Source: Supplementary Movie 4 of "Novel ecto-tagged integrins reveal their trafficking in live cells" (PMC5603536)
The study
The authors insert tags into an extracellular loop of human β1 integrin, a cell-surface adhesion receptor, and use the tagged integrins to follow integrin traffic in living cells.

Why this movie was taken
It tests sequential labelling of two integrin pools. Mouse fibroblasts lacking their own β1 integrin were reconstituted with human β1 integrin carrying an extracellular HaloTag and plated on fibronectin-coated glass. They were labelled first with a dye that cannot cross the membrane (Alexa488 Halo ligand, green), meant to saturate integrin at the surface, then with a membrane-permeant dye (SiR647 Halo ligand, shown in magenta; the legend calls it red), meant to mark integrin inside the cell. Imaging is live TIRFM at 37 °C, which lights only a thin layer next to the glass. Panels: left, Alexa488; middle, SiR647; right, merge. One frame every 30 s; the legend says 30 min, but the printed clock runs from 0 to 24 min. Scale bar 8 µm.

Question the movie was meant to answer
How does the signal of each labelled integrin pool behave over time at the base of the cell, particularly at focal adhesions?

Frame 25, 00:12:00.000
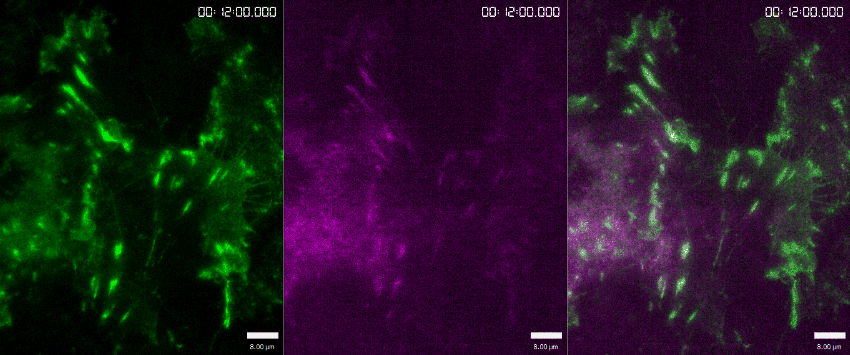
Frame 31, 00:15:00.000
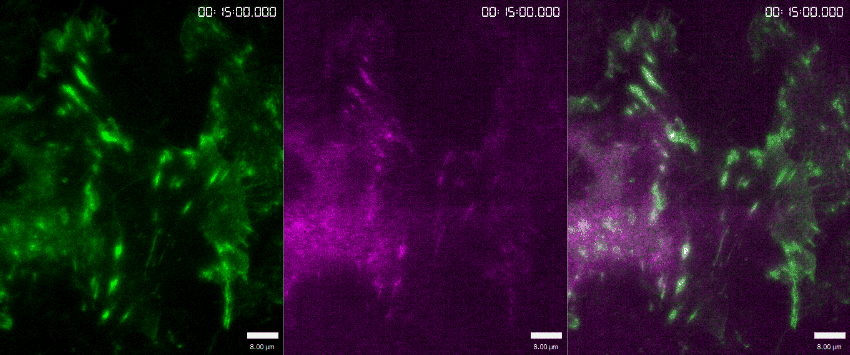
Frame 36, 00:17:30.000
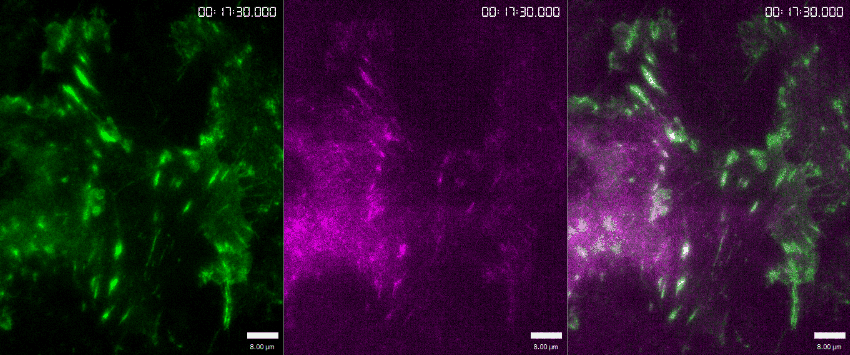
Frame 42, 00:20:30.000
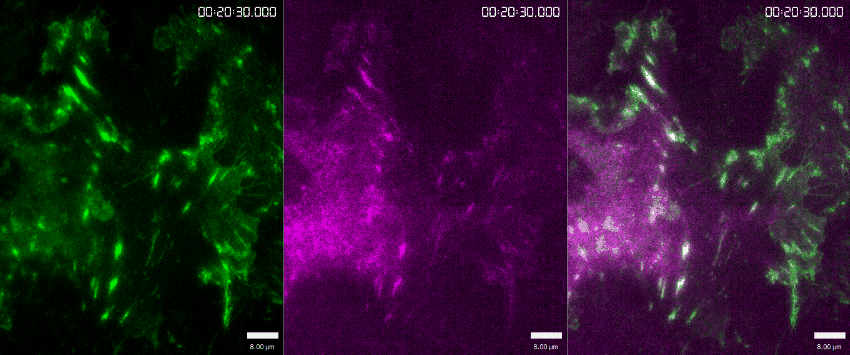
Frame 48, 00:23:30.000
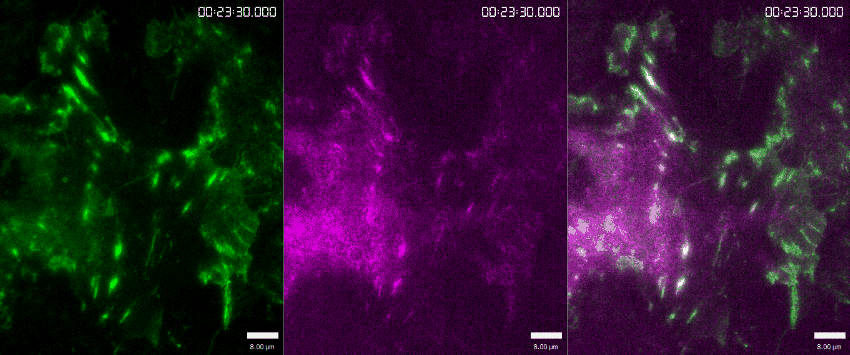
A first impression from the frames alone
SiR647-integrin rises after a delay of about 12 minutes, then levels off, while Alexa488 stays in the same adhesions. Frames: SiR647 is nearly level to about 12 min, climbs in haze and adhesions together, and flattens after about 20 min, with no matching Alexa488 rise or large loss. Knowledge: an inside pool feeding adhesions should tend to empty as they fill, and SiR HaloTag ligand is fluorogenic, so late dye binding would also raise the signal. Inference: the delay and parallel rise could reflect a wave of export reaching the base, ongoing labelling, or a change in far-red illumination after the blur at 12-14 min. Addition without replacement would mean adhesions can take up extra receptor, or that unlabelled receptor is what gets displaced.

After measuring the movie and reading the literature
Late far-red rise is field-wide, already plotted
The far-red integrin signal stays flat for about 12-13 minutes and then climbs, as the paper itself plots, but it climbs within about a minute everywhere measured, including a second cell and cell-free glass, so this one movie cannot show that the rise is receptor arriving at adhesions.

The tests that would settle the cause (fixed labelled cells imaged live, laser and focus logs, dye washout, secretion block) are not in the files. What follows is one movie with two cells.

The question is whether internal integrin, tagged far-red, arrives at adhesions after a delay and adds to receptor already there. The time course is real. Far-red haze in the left cell is level until about 13 min, then climbs from 116 to 169 and from 76 to 110 display units. Of 54 adhesions, 40 gain more than 1.2-fold over local background. Green shows no large loss once blur is allowed for. Levelling off is clear only in the left haze.

The first reader compared too few places. All eight regions rise, including the right cell and three patches of glass, reaching half their rise within a frame of each other; fitted break points fall between 12.0 and 13.0 min in all seven regions fitted. Late brightness against early brightness is nearly one straight line across the field, slope 1.68, r 0.974, against a gain of 1.01 in an early-versus-early comparison. Only 7 of 54 adhesions gain more than their surroundings. The onset lies within a focus disturbance. Noise stays on the same photon curve, so the increase is detected light and not contrast stretching.

Two cells have no evident reason to export receptor in the same minute by the same factor, and an exporting pool should not brighten in step with its target. I infer an optical change in the far-red path as the main cause, about 65%. Several measurements go against it. The climb is slow, the gain is uneven and highest in the upper-left lamella, break points differ by up to a minute, two lower-left adhesions double against weaker rings, and the 488 channel does not brighten. Glass may carry stray light from the cells. Delivery spread over the whole basal membrane, or a change in dye brightness, would also look broad. Real delivery may lie beneath: fixed cells show a 2.5-fold ratio increase in an hour.

The paper already plots the finding. Fig. 7e is this field and Fig. 7f, from 4 adhesions, shows the flat start, rise and late flattening with green much steadier, read as delivery. The nearest other work is triggered integrin release, seen at the base from 13 min, and hour-scale exchange of HaloTag-integrin.

What this check adds is a caution: the delay, and 'addition without replacement', should not be drawn from this movie alone.

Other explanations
1) Delivery of internal integrin as main cause of the timed rise (paper's reading): about 18%. For: fixed-cell SiR/Alexa ratio up about 2.5-fold in 1 h (388 and 523 adhesions, 6 cells per condition); 25 of 26 green-stable adhesions gain over 1.2-fold, two lower-left ones 2.2-2.3 against rings of 1.4-2.0; left-cell rings and adhesions gain more than right ones. Delivery to the whole basal membrane would also raise the rings, so 7 of 54 does not exclude it. Against: same break in the second cell, field-wide proportionality. Some slower delivery under the common rise is likely and not excluded.
2) Dye chemistry (late binding of leftover SiR ligand, or a medium, temperature or pH change): about 14%. For: would act on both cells. Against: late binding predicts growth from the start; three washes in Methods. Untested.
3) Display rescaling or camera gain: about 3%; against, noise curve.
4) Lateral drift or repeated frames: rejected (drift 0.5 px or less at the frames sampled, no identical neighbours).

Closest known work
PMC5603536 (source; opened in passages): same curve, same cell, Fig. 7f; no haze, glass or second-cell comparison. What is left as new is only that comparison, which is a caution about the curve. PMC2359743 (opened in passages): HaloTag on a truncated beta1 integrin, surface then internal dye; green internalises at 1 h, red reaches the surface later; same strategy, hours, imaging every 20 min, not TIRF of adhesions. PMC12671483 (opened in passages): biotin-released alpha5 integrin, TIRF signal at the base from 13 min; a delayed wave, but triggered, whereas nothing synchronises export here. PMC6605799 (not opened; abstract opening): secretion hotspots beside focal adhesions.

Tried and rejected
Ring-subtracted adhesion contrast alone: blur lowers it in both colours, and its gain correlates with green gain (r 0.60), so blur-tolerant discs and a green-stable subset were also used. Contrast stretch or camera gain: noise curve unchanged. Drift: too small. Saturation: no pixels at the ceiling of 239 in the measured late regions. Movie 3 as positive control for the whole-field slope: it finds the known quench (0.87 to 0.46 to 0.33) and the slow fall before it; this also shows that a genuine chemical change can be field-wide, so common mode alone does not prove an optical artefact. My earlier statement that no adhesion-specific component exists was too strong and has been narrowed to the counts in a check.

